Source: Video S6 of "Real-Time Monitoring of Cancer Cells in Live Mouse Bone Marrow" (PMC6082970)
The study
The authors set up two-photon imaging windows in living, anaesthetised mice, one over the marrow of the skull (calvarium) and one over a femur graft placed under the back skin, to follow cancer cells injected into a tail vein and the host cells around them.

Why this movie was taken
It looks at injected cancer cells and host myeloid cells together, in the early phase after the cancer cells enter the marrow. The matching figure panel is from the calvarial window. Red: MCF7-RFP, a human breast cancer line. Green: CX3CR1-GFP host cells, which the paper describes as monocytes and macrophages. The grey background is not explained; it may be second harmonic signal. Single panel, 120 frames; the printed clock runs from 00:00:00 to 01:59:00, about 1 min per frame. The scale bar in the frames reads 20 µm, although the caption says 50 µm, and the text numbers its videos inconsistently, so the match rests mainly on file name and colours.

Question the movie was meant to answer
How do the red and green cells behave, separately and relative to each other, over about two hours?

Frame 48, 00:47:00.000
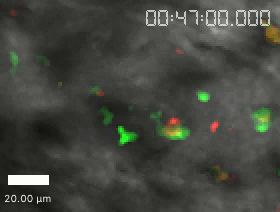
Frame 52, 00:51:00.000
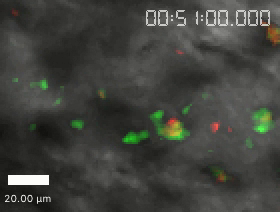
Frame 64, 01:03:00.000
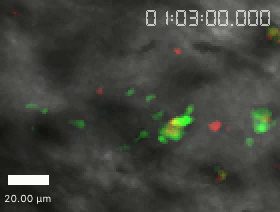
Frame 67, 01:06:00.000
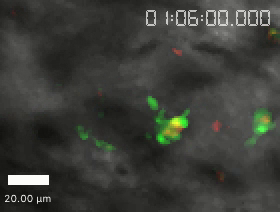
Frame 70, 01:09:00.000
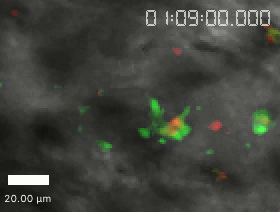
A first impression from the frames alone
Phagocytes crowd one host-tumour pair and ignore neighbouring tumour material. Seen: a second, third and fourth GFP cell reach or nearly reach the pair after about 50 min, while the isolated RFP body stays in view for about an hour (about 37-95 min) with no GFP cell on it. The earlier ring measurement gave 16% GFP cover near the pair, 2% at random points and under 1% at the isolated body. Inference: RFP material alone is not the cue. The cue could come from the phagocyte already holding cargo, from exposed death signals on this fragment, or from the local vessel wall. Known: macrophages elsewhere can swarm around a damaged or feeding site. Caveat: one field, returning cells counted repeatedly, and the host cell's own processes lie in the ring.

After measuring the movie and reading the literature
Host cells briefly gather at one tumour fragment
In one living mouse marrow field, host phagocyte signal thickens for about 45 minutes around one tumour fragment already held by a phagocyte (1 of 2 such pairs compared), but part of it is that cell's own body, and the 'ignored' fragment nearby is no emptier than ordinary marrow.

The decisive tests for a cue (vessel and death-signal labels, full stacks, receptor block) cannot be run on this file, and the repeat test was negative: 0 of 3 movies, 1 of 18 red bodies, chance level, though weak. The first reader's crowd is partly real at 1 pair; the contrast with the free fragment is not supported.

Green signal in a ring 7-12 µm from the pair is mostly 17-24% in frames 51-100 and falls below 5% by the end. No far ring exceeds about 13% in a 20-frame block. Frame by frame, one cell clearly comes from the north-east and red is fully covered in frames 56-57. Another probably joins from the north-north-west near frames 62-73, and one stops about 10 µm short. An early north-west arm rises from the host cell. Later a bright north-west body stays for tens of minutes; whether it is a newcomer or the host's own cannot be settled. Removing everything joined to the host leaves at most 7%, but that also discards true contacts. Nor is 50 minutes a clean onset: a cell was beside the pair in frames 8-27.

Are cells drawn in? Forty fragmented tracks give no inward bias (cosine 0.09±0.09 after frame 46). Entries within 12 µm are average for travelled places (5 against 4.0). Entries within 15 µm are high (9 against 5.0), which goes against a pure chance reading, although it is one of four such tests. Local lingering therefore stays open; distant attraction has no support.

The isolated red body has no green within 6 µm in any of 120 frames, but 29% of the field is never visited within 5 µm and half of random points have as few entries. Cells pass it at 12-18 µm. So it cannot show that tumour material alone is no cue. The right-hand green cell with red inside draws almost no visitors for 100 frames: crowding occurs at 1 of 2 held bodies, with the second partly cut by the frame edge.

The paper's Figure 2A of this field shows dim green the movie hides, including near the pair at time zero. The paper arrows this pair as engulfment and reports repeated contact, without arrival counts or a free-fragment comparison. Gathering of such monocytes at tumour sites is known in lung. What is left is one measured, transient case in marrow, its cause untested. Full stacks over many pairs, with vessels labelled, would decide.

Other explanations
1. Local arrest or contact-dependent holding at this pair (about 25%). For: peak unique in the field, high 15 µm count, long-lasting north-west body, red partly exposed. Against: 1 pair, no inward bias, a cell already near at frames 8-27, no repeat in 3 movies.
2. Cue from any phagocyte already holding cargo (about 5%). For: crowding at 1 of 2 such cells. Against: the right-hand cell with RFP inside has 1-5% ring cover until the last block. That cell is at the frame edge and may differ in depth, so this is not a full exclusion.
3. Projection, focus or display effect (about 10%). For: the movie display hides dim green that Fig. 2A shows at both times, including near the pair at 0 min; the isolated body's RFP fades in and out. Against: the north-east arrival is continuous over frames.
4. 'RFP alone is not the cue' cannot be inferred: 1 free body, at a spot no emptier than about half of random points.

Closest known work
Nearest opened for the event: the source paper, PMC6082970: same field, engulfment and repeated contact. Left as new: a measured transient ring excess at 1 pair; no new mechanism.
PMC5673063 (opened): summarises Hanna 2015, in which patrolling monocytes give up patrolling and accumulate at tumour sites in lung through CX3CR1, and engulf cancer cells. Same kind of event; different organ, with a cue tested there and not here.
PMC8849286 (opened): cites Headley 2016 (tumour material rapidly ingested by myeloid cells) and finds NK cells dominate early clearance in lung.
PMC8648768 (opened): only the citation of Uderhardt 2019 (resident macrophages cloak microlesions) was seen.
PMC4072804 (abstract only): CX3CR1-GFP monocytes accumulate around schistosome eggs in liver with altered patrolling.
The Headley and Hanna originals were not available under the ids tried.

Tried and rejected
Grey-level barrier: mobile GFP cover does not follow grey level (0.6-1.5% across deciles). Drift and repeated frames: none found. Long-range attraction: no inward bias at the pair. First ring map used a static mask that removed a lingering body beside the pair; replaced by the raw ring and by removal of host-joined GFP. Repeat test in Videos 7-9: 18 bodies, null at chance, but weak. Simulated persistent walks: not run.

